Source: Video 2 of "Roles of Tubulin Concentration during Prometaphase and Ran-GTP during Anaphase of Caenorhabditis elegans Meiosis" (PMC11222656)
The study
The authors tag the Ran regulators RAN-3 (Ran-GEF, which makes Ran-GTP) and RAN-2 (Ran-GAP) with an auxin-induced degron, remove them with auxin, and film the female meiotic divisions, which occur without centrosomes. They also study how soluble tubulin is distributed around the spindle.

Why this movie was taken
It is an example of meiosis I and II after RAN-3 depletion, to compare with a control movie. The strain carries RAN-3::AID::HALO and TIR1 (mRuby-tagged in the text) and had 4 h of auxin. GFP::tubulin is green; mCherry::histone H2b marks chromosomes, called magenta in the caption but red in the frames. It is one panel, apparently single-plane spinning-disk imaging in utero in an anaesthetised worm. The methods give 30 s between frames for meiosis movies, but this file has no clock or scale bar, so its timing and scale are unsure. No labels identify the separate structures in view.

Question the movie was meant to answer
How do the spindle and chromosomes behave through the two meiotic divisions when RAN-3 is depleted?

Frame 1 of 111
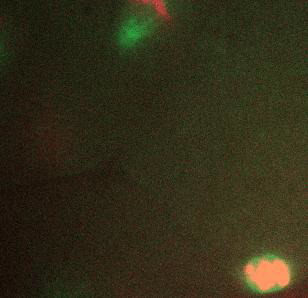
The system is a fertilised C. elegans oocyte in the uterus, dividing its chromosomes twice without centrosomes. Normally, microtubules assemble around six bivalents after nuclear envelope breakdown, and motors and crosslinkers sort them into a bipolar spindle at the cortex. The spindle then shortens, rotates and sends half the chromosomes into a polar body, and a second spindle forms for meiosis II. RAN-3, the chromatin-bound Ran-GEF, makes Ran-GTP near chromosomes; in other systems this releases spindle assembly factors from importins. Auxin has already acted for 4 h, so the movie tests what meiosis achieves with little RAN-3.

At this moment the oocyte's spindle is probably the compact, lobed chromatin mass at the edge of the largest expanse of cytoplasm. Tubulin overlaps this chromatin and extends beyond it as a close shell without asters, as expected of a short acentrosomal spindle, although histone saturation hides how the chromosomes are arranged and the exact stage. A second, hazy tubulin patch with a histone streak beside it lies in a neighbouring cell, so it is more likely one pole of an embryo's mitotic spindle. The oocyte's cytoplasm shows only faint, diffuse tubulin, probably mostly soluble.

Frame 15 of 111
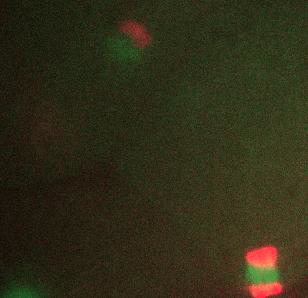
The oocyte segregates its chromosomes, so the lobed mass at its edge was the meiotic spindle, presumably in late metaphase I. A gap splits it into two histone-rich sets by about frame 8. The sets barely part until frame 10, then separate faster, so that by frame 15 they are about 60% farther apart than at frame 8. Tubulin disappears from around the outer faces of the chromosomes and is left mainly as a block between them, which already narrows by about a quarter. This fits known acentrosomal anaphase: the poles disassemble while central-spindle microtubules elongate and probably push the sets outward. Both sets stay compact, with no obvious laggard in this plane. With RAN-3 depleted, this oocyte can still orient and separate two chromosome masses, although residual RAN-3 or Ran-GTP may contribute.

In a neighbouring embryo, a histone crescent curves around the hazy tubulin patch, then thickens as the tubulin fades, resembling anaphase chromosomes beside a centrosome. A ring-like tubulin patch that comes into view belongs to a third cell, across a visible boundary, and is probably another centrosome.

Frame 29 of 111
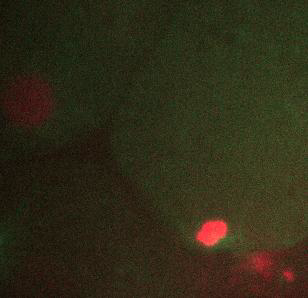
The oocyte finishes anaphase I and appears to be expelling one chromosome set as the first polar body. The sets keep separating until about frame 22, reaching more than two and a half times their frame 8 distance, then stay nearly equally far apart. The central spindle narrows throughout: it has already lost about two fifths of its width by frame 20, while still elongating, and shrinks to a tilted, bent strand a third as wide as at the start by frame 27. Elongation and narrowing therefore overlap, and only the final thinning follows the stall. The narrowing probably reflects microtubule bundling or loss and squeezing by the polar-body contractile ring, though no membrane marker shows the ring. By frame 29 the retained chromosomes form a compact mass just inside the oocyte with only wisps of tubulin beside it, while a dim histone mass lies outside its edge, probably the discarded set. A focus shift from frame 28 exaggerates the dimming, so completed abscission is unproven. No meiosis II spindle has assembled yet.

In the neighbouring embryo, the mitotic chromosomes fade. The round, evenly histone-filled nucleus that sharpens there was a dim haze at the same site from the start, so it is a different, interphase nucleus coming into focus.

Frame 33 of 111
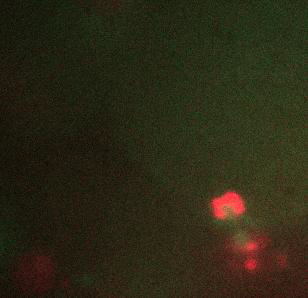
The oocyte is probably between the two divisions, with one chromosome set retained and the other outside its edge. As the focal plane shifts, the retained set fades by frame 32 while a bright, two-lobed histone mass sharpens just beyond the tubulin-containing cytoplasm. This strengthens its identification as the first polar body, and its earlier dimness was at least partly due to focus.

When the retained chromosomes return to focus at frame 33, they form a lobed horseshoe with weak tubulin in the hollow facing the polar body. The dyads may be loosening from their anaphase cluster as meiosis II begins, but a different optical section through the same mass could look similar. The hazy tubulin spot between the two sets is probably a central-spindle or midbody remnant, so complete abscission remains unproven. No bipolar meiosis II spindle is visible, and it is too early to call that a defect of RAN-3 depletion.

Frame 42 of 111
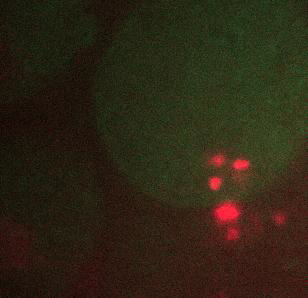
The oocyte is entering meiosis II: its retained chromosomes break out of the anaphase I cluster and spread around a new tubulin cloud. This supports real loosening over the optical-section alternative raised earlier. The horseshoe resolves into two histone-rich bodies that move gradually apart, while hazy tubulin fills the space between them and grows about threefold from frame 34 to frame 41. Microtubules are probably assembling among the dyads and pushing or carrying them outward before bipolar sorting. Anaphase II is less likely, because several bodies scatter around the cloud instead of forming two opposed sets. Some tubulin therefore still gathers at the chromosomes after RAN-3 depletion, but no fibres or poles are evident.

At frame 42 three distinct chromosome bodies, and perhaps a blurred fourth, lie inside the oocyte, while the probable polar body sits just outside its now visible edge. The tubulin cloud's sudden loss coincides with a focal shift, so it need not mean disassembly. The dispersal itself is not clearly abnormal: in another movie of this study, with no stated Ran depletion and a mutant GFP::tubulin, the chromosomes also part into separate bodies between the divisions.

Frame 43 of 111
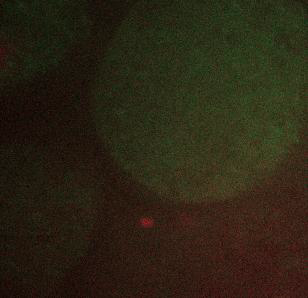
The oocyte shows no interpretable meiotic step here, because the optical plane has almost certainly moved off its chromosomes. The dispersed dyads and the probable polar body vanish together within one frame, while the oocyte's rounded outline and its neighbours stay in place. Real decondensation or histone loss would not erase chromatin both inside and outside the oocyte at once. The meiosis II chromosomes therefore probably remain scattered at another depth, and the three or four bodies counted at frame 42 are a minimum, since six dyads are expected.

At this level the oocyte's cytoplasm holds diffuse tubulin with no asters or fibres, consistent with a largely soluble pool away from the chromosomes. A small, compact histone spot, with a fainter one beside it, lies outside the oocyte; these could be sperm nuclei in the uterus or polar-body chromatin, but their origin is unresolved. This frame neither supports nor weakens a RAN-3-dependent spindle defect.

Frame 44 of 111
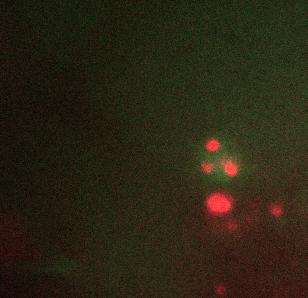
The oocyte is still in early meiosis II, with its dyads spread around a tubulin cloud that has not become a visibly bipolar spindle. When focus returns, three separate chromosome bodies and a blurred fourth sit in and around this cloud, much as at frame 42, so their absence at frame 43 was optical. The cloud is back too, so its loss at frame 42 was probably focal rather than disassembly.

GFP::tubulin is enriched between the bodies, most clearly on the side toward the probable polar body, but shows no fibres or poles. Some of it is probably short or unsorted microtubules, built by residual Ran-GTP or Ran-independent pathways; some could be soluble tubulin concentrated around the chromosomes, which this haze cannot separate. The first polar body's chromatin remains one compact mass with little tubulin, unlike the scattered dyads. Several small histone spots farther out make uterine sperm more likely for those seen at frame 43.

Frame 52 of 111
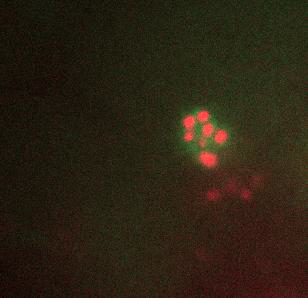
The oocyte appears to be taking back its first polar-body chromosomes while tubulin gathers around its dyads. The outer set stays large and compact until frame 48. From frame 48 to 51, about 1.5 min if frames are 30 s apart, it moves toward the dyads, closing about a quarter of the gap, meets the edge of the tubulin cloud and falls to about half its former area. Refocusing is unlikely to explain this, because the sperm-like nuclei nearby keep their brightness and spacing while only the outer set moves among them; nor do the dyads approach the cortex. Probably the polar-body furrow never sealed and regressed. In other spindle-defective C. elegans oocytes, furrows can pinch and then release chromosomes back into the cytoplasm (PMC7571700). No membrane marker shows it here.

The cloud roughly doubles by frame 51, so microtubule assembly is probably continuing, although smooth haze could include enriched soluble tubulin. At frame 52 the section does change, and tubulin surrounds six histone bodies, one dim, with the shrunken outer mass touching them and no plate or poles. Six would match the expected dyads, but some may already have come from the outer set, so the count cannot show equal segregation. A lasting failure of bipolarity is not yet shown.

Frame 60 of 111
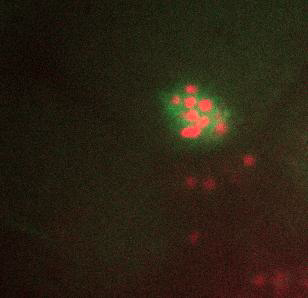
The oocyte keeps adding tubulin around its meiosis II chromosomes but still does not visibly sort them into a bipolar spindle. Tubulin in the cloud nearly doubles between frames 52 and 60; at frame 59 it is a smooth wedge with chromosomes along one side, while at frame 60 they are scattered through it. That abrupt switch is mostly refocusing, since the sperm-like nuclei outside change too, but neither view shows a plate or two poles. Probably microtubules are being made faster than they are sorted, though soluble tubulin may contribute: in another movie of this study a mutant GFP::tubulin also becomes concentrated around the chromosomes in meiosis II.

The former polar-body mass now lies in contact with the cloud, becomes two-lobed by frame 55 and then cannot be told from its neighbours. At frame 60 at least nine histone bodies, some touching, lie within the cloud, more than the six dyads expected. This strengthens the view that the outer anaphase I set has rejoined the oocyte's chromosomes and is separating into its own dyads. Alternatively, some dyads may have split into sister chromatids, but no ordered anaphase II separation is visible.

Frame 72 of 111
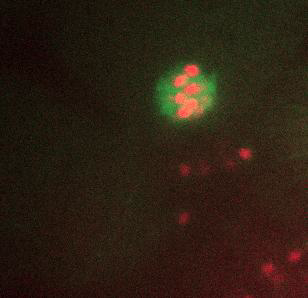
The oocyte now appears to sort its meiosis II chromosomes into a bipolar-like array. Up to about frame 64 the histone bodies stay scattered through the tubulin. From frame 66 they gather, and by frame 72 they form a rough band across a brighter, rounder cloud, with tubulin on both flanks. Total tubulin rises by about a quarter from frame 60. Several bodies lengthen across the band, as if pulled or aligned by microtubules. Motors and crosslinkers probably still sort microtubules using residual Ran-GTP or Ran-independent pathways. No focused poles are visible, and a tilting spindle could mimic some of this alignment. Whether the array forms late is not established, because no matched control of meiosis II is available.

About eleven bodies are distinguishable at frames 63 and 64, and no separate polar-body mass lies nearby. This favours return of the anaphase I set to the oocyte, meaning first polar-body extrusion probably failed; split sister chromatids remain possible. The lower count at frame 72 probably reflects overlap. No anaphase II has begun.

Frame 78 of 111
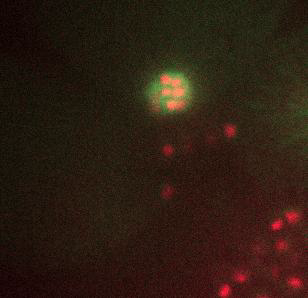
The oocyte's meiosis II spindle shortens and probably turns toward the cortex. Through frame 74 the chromosomes still form a band with tubulin on both flanks. From frame 72 to 77 the cloud loses about a fifth of its area while its total tubulin falls by less than a tenth and it grows brighter, so the array is compacting rather than losing tubulin. By frames 76 and 77 about ten to twelve histone bodies spread across it, as if the plate were seen more nearly face-on. In normal oocytes, APC-dependent shortening and dynein-driven rotation precede anaphase, so residual Ran-GTP may still allow this step. Renewed scattering of the chromosomes is an alternative that a single plane cannot exclude.

The fuller count is close to the twelve dyads expected if both anaphase I sets were retained, strengthening the case for failed first polar-body extrusion, although split sister chromatids could also raise it.

At frame 78 the spindle jumps toward the sperm-like nuclei outside the oocyte and dims, leaving about six clear bodies arranged roughly as three pairs. Those nuclei stay equally bright and in place, so this is probably the spindle itself moving or tilting out of the plane, not a refocus of the whole field. The pairing alone does not establish anaphase II.

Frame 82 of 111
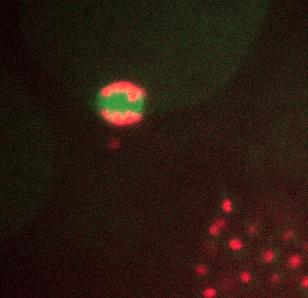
The oocyte has entered anaphase II, so RAN-3 depletion did not prevent the building of a spindle that can separate chromosomes in two directions. The spindle, already dimming at frame 78, left the plane further at frames 79 and 80 and was lost at frame 81, hiding anaphase onset. When it returns at frame 82, two broad, curved chromosome sets face each other with dense tubulin between them and almost none on their outer faces. As in anaphase I, this fits pole disassembly while central-spindle microtubules probably push the sets apart. The spindle sits at the oocyte's edge with one set toward the cytoplasm and the other outward, so the move and turn toward the cortex suspected at frame 78 probably did occur.

A delay is not established. At 30 s per frame, about 37 min separate the two anaphases, against roughly 29 min by the clock of another movie in this study with no stated Ran depletion; one oocyte of each, in different strains, cannot show a difference.

One chromosome in the inner set projects toward the midzone and may be lagging. The sets' width would suit a doubled complement after failed first polar-body extrusion, but merged, saturated chromatin prevents counting. Whether a polar body will form is still open.

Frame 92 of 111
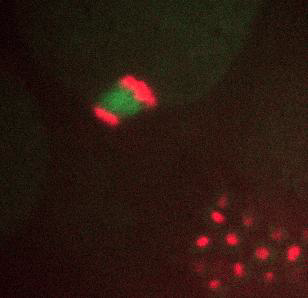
The oocyte carries anaphase II forward, with its two chromosome sets moving steadily apart by more than half their starting separation. Tubulin that overlapped the chromosomes at frame 82 largely disappears from them, leaving a block between the sets. This fits continued loss of polar microtubules while central-spindle microtubules elongate and probably push outward. The block loses about a third of its width, mostly before frame 87, and dims slightly, perhaps as microtubules are lost or bundled, though bleaching or focus could contribute.

The suspected laggard merges into the inner set, so no obvious chromosome is left behind in this plane. RAN-3-depleted oocytes can therefore still drive an ordered-looking anaphase II, although equal segregation cannot be judged.

The spindle tilts progressively, and its outer set lies beyond the oocyte's visible outline. The midzone is not pinched, so squeezing by a polar-body ring is not evident. A dim histone spot just outside fades from focus; it is as small as the sperm-like nuclei and far smaller than the anaphase I outer set was, so it is probably a sperm. With no extruded mass in view, failed first extrusion remains probable but unproven.

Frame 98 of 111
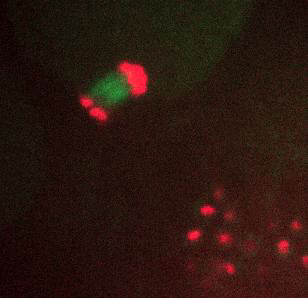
The oocyte is still in anaphase II, and its central spindle continues to lengthen. The chromosome sets gain about another quarter in separation, at roughly their earlier pace, while tubulin stays between them and is nearly absent from their outer faces. This keeps outward pushing by midzone microtubules as the likely drive, even with RAN-3 depleted. The tubulin block narrows slightly and tapers toward the outer set, but it is not pinched into the strand seen in late anaphase I, so polar-body cytokinesis is not yet evident.

The inner set shortens and thickens from a curved plate into a compact clump, probably as its chromosomes pack together. The outer set dims and then sharpens as two separate pieces. The dimming is probably focal, and the gap could be a slice through a curved or ring-like set or real loosening. Its smaller profile therefore does not establish unequal segregation. No chromosome visibly trails in the midzone, supporting the earlier reading that the suspected laggard joined the inner set.

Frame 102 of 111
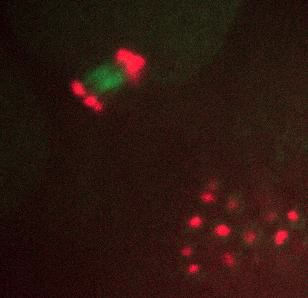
The oocyte is late in anaphase II, and its spindle is still elongating, though probably more slowly. The chromosome sets gain just under a tenth in separation, less per frame than before. Part of this may be apparent, because one end of the inner set blurs out of focus and shifts its visible centre. Drift of the whole tissue, shared by the distant sperm-like nuclei, explains most of the spindle's movement.

Tubulin remains between the sets as a broad, slightly dimmer and narrower block, so the midzone persists as the likely pushing structure. It has not collapsed into a thin strand as in anaphase I, and polar-body constriction is still not evident with RAN-3 depleted.

The outer set keeps its two pieces throughout, which makes a momentary focus artefact unlikely, but they stay aligned and nearly touch by frame 102. A section through a curved or ring-like set therefore fits better than progressive loosening. No chromosome lags visibly in this plane.

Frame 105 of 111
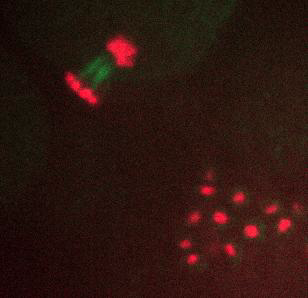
The oocyte appears to be ending spindle elongation in anaphase II. The chromosome sets stay almost equally far apart from frame 102, so the outward pushing inferred earlier has probably stalled. Their axis holds its tilt until frame 104 and then swings back slightly. The central-spindle tubulin narrows only by about a tenth more and dims by about a fifth, continuing a gradual narrowing that began with anaphase II itself. By frame 105 its haze resolves into two roughly parallel strands with a dimmer gap between them. Microtubules are probably being lost or gathered into bundles; the strands could also be the walls of a hollow midzone cut by the focal plane, which has shifted and may sharpen them. As in anaphase I, narrowing accompanies elongation rather than following it, so this late sequence persists after RAN-3 depletion. The midzone is not pinched at its middle and remains about half as wide again as the anaphase I strand, leaving polar-body constriction unproven.

The outer set's two pieces join into a nearly continuous bar, which further favours a section through one coherent set over loosening. The inner set remains a compact clump, and no laggard is visible.

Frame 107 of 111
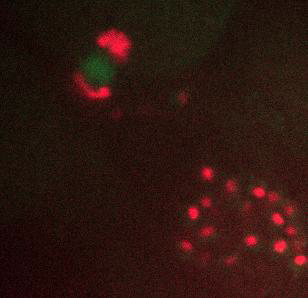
The oocyte remains in late anaphase II, with no demonstrable progress because the optical section changes abruptly. The inner chromosomes and tubulin strands dim at frame 106; at frame 107 the distant sperm-like nuclei reappear in a different arrangement, so worm movement or refocusing is more likely than a sudden spindle change. The sets gain no separation, consistent with elongation having stalled, although the altered plane limits measurement. Their axis swings back by roughly a quarter of a right angle, which may be real turning or simply a different part of the outer set coming into the section.

The outer set now curves like a shallow bowl around the midzone, supporting one coherent, curved chromosome set. Tubulin fills the space between the sets as a broad, rounded haze, so the two strands seen at frame 105 depend on the section, and remodelling into bundles is unproven. The midzone persists without pinching, so second polar-body cytokinesis remains undemonstrated after RAN-3 depletion.

A dim histone spot just beyond the outer set matches the sperm-like nuclei in size and is much smaller than the first extruded set was, so it is more likely a sperm than first polar-body chromatin.

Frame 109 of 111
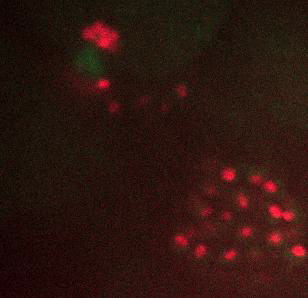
The oocyte is still in late anaphase II, with elongation apparently stalled. The inner chromosomes and the visible part of the outer set stay about as far apart as before while the whole spindle drifts. Most of the outer bowl abruptly blurs into a dim haze by frame 108, leaving its formerly brightest end as a compact spot. That spot is therefore probably a slice through the same set, not a loss of chromosomes or unequal segregation.

The midzone tubulin dims and looks smaller. Central-spindle microtubules may be disassembling late in anaphase, but the same focal shift could explain it. No pinching is visible, so second polar-body formation remains unproven after RAN-3 depletion.

The inner set shows lobes around a dimmer centre by frame 109, suggesting packed individual chromosomes, perhaps in a ring; no nucleus has formed.

The dim spot beyond the outer set now lies among several small histone spots strung outside the oocyte, making sperm somewhat more likely than first polar-body chromatin, though neither is proven.

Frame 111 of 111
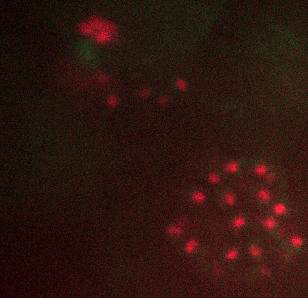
The oocyte ends the movie in late anaphase II, with elongation stalled and no pronucleus formed. The distance between the inner set and the outer remnant is unchanged, and both drift together with the nearby sperm-like nuclei. The outer remnant fades sharply at frame 111 while those nuclei become clearer, which points to a change of depth rather than chromatin loss. Midzone tubulin narrows, then shrinks and dims. Central-spindle microtubules may be disassembling, but the inner chromosomes blur too, so focus could explain much of this.

The distant compact nuclei, probably sperm, rearrange and a touching pair separates; sperm crawling, tissue movement and refocusing could all contribute.

Overall, this RAN-3-depleted oocyte separated chromosomes in both divisions, but its meiosis II chromosomes scattered for a long time before a bipolar-like array formed. Residual Ran-GTP or Ran-independent assembly probably sustained it. First polar-body extrusion probably failed, and second extrusion is not shown; attributing either to RAN-3 loss needs the control.

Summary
The oocyte divides its chromosomes twice without centrosomes: microtubules gather around chromatin, are sorted into a bipolar array and, in anaphase, probably push chromosomes apart from a central spindle. Times assume 30 s per frame from the movie's start. The first frame shows compact chromatin within tubulin, presumably late metaphase I. Two sets separate by about 3.5 min (frame 8); elongation ends near 10.5 min (frame 22), while the midzone narrows throughout to a strand by 13 min. One set then appears outside the oocyte's edge. By about 20 min (frame 42) chromosomes disperse around a growing, poleless tubulin cloud. At 23.5–25 min (frames 48–51) the outer set moves back to the cloud and shrinks. Chromosomes gather from 32.5 min, form a band by 35.5 min (frame 72), and the array compacts by 38 min. At 38.5 min (frame 78) the spindle shifts toward the cortex. Anaphase II is evident at 40.5 min (frame 82), its onset hidden by defocus. Elongation slows and stalls around 50–52 min. At 55 min the oocyte has no pronucleus and no demonstrated second polar body. Residual Ran-GTP or Ran-independent assembly probably sustained both divisions.

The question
The movie answers this partly. After RAN-3 depletion, chromosomes still separate into two sets in both divisions (frames 8–29 and 82–105), with tubulin between the sets and little on their outer faces. Meiosis I assembly was not filmed. In meiosis II, chromosomes stay scattered in a tubulin cloud for roughly 12 min (frames 42–66) before a bipolar-like band appears (frame 72), without resolved poles. First polar-body extrusion probably failed: the outer set returns at frames 48–51, and about ten to twelve bodies are visible at frames 63–77. Second extrusion is not shown. A delay is not established, since the two anaphases lie about 37 min apart here and about 29 min apart in another movie of this study with no stated Ran depletion, in a different strain; chromosomes also part between the divisions there. The control movie covers only meiosis I, with clear fibres, a shift to the cortex and anaphase. Knock-down of RAN-1 is reported not to prevent polar-body extrusion (PMC7571700), so blaming the failed extrusion on RAN-3 loss needs more oocytes, a matched meiosis II control, a measure of remaining RAN-3 and focus-corrected stacks.

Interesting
1. The outer anaphase I set moves back in within about 1.5 min (frames 48–51) while nearby sperm-like nuclei stay in focus, suggesting that the polar-body furrow never sealed and regressed. Such release of chromosomes is known in other spindle-defective oocytes (PMC7571700). I am fairly confident of the return, less of its cause. Membrane and myosin markers with z-stacks, or photoconverting the outer set's histone, would test it.

2. Scattered chromosomes later gather into a band (frames 66–72), and the tubulin cloud then loses about a fifth of its area with little loss of total tubulin (frames 72–77). Sorting and shortening may proceed with little Ran-GTP, or a Ran-independent pathway may take over. I am fairly confident of the gathering, less of its cause. Tracking dyads in 3D with pole markers, while grading RAN-3 depletion or co-depleting the chromosomal passenger complex or sorting motors, would separate these.

3. Both midzones narrow as they lengthen, but at equal chromosome separation the anaphase II midzone is about 40% wider than that of anaphase I (frames 98 and 22), and it never thins to a strand. A doubled chromosome set may build a wider midzone that resists or delays constriction. Confidence is low, given focal shifts and the movie's end. Midzone width could be compared in oocytes that did or did not extrude the first polar body, using SPD-1 and ring markers.

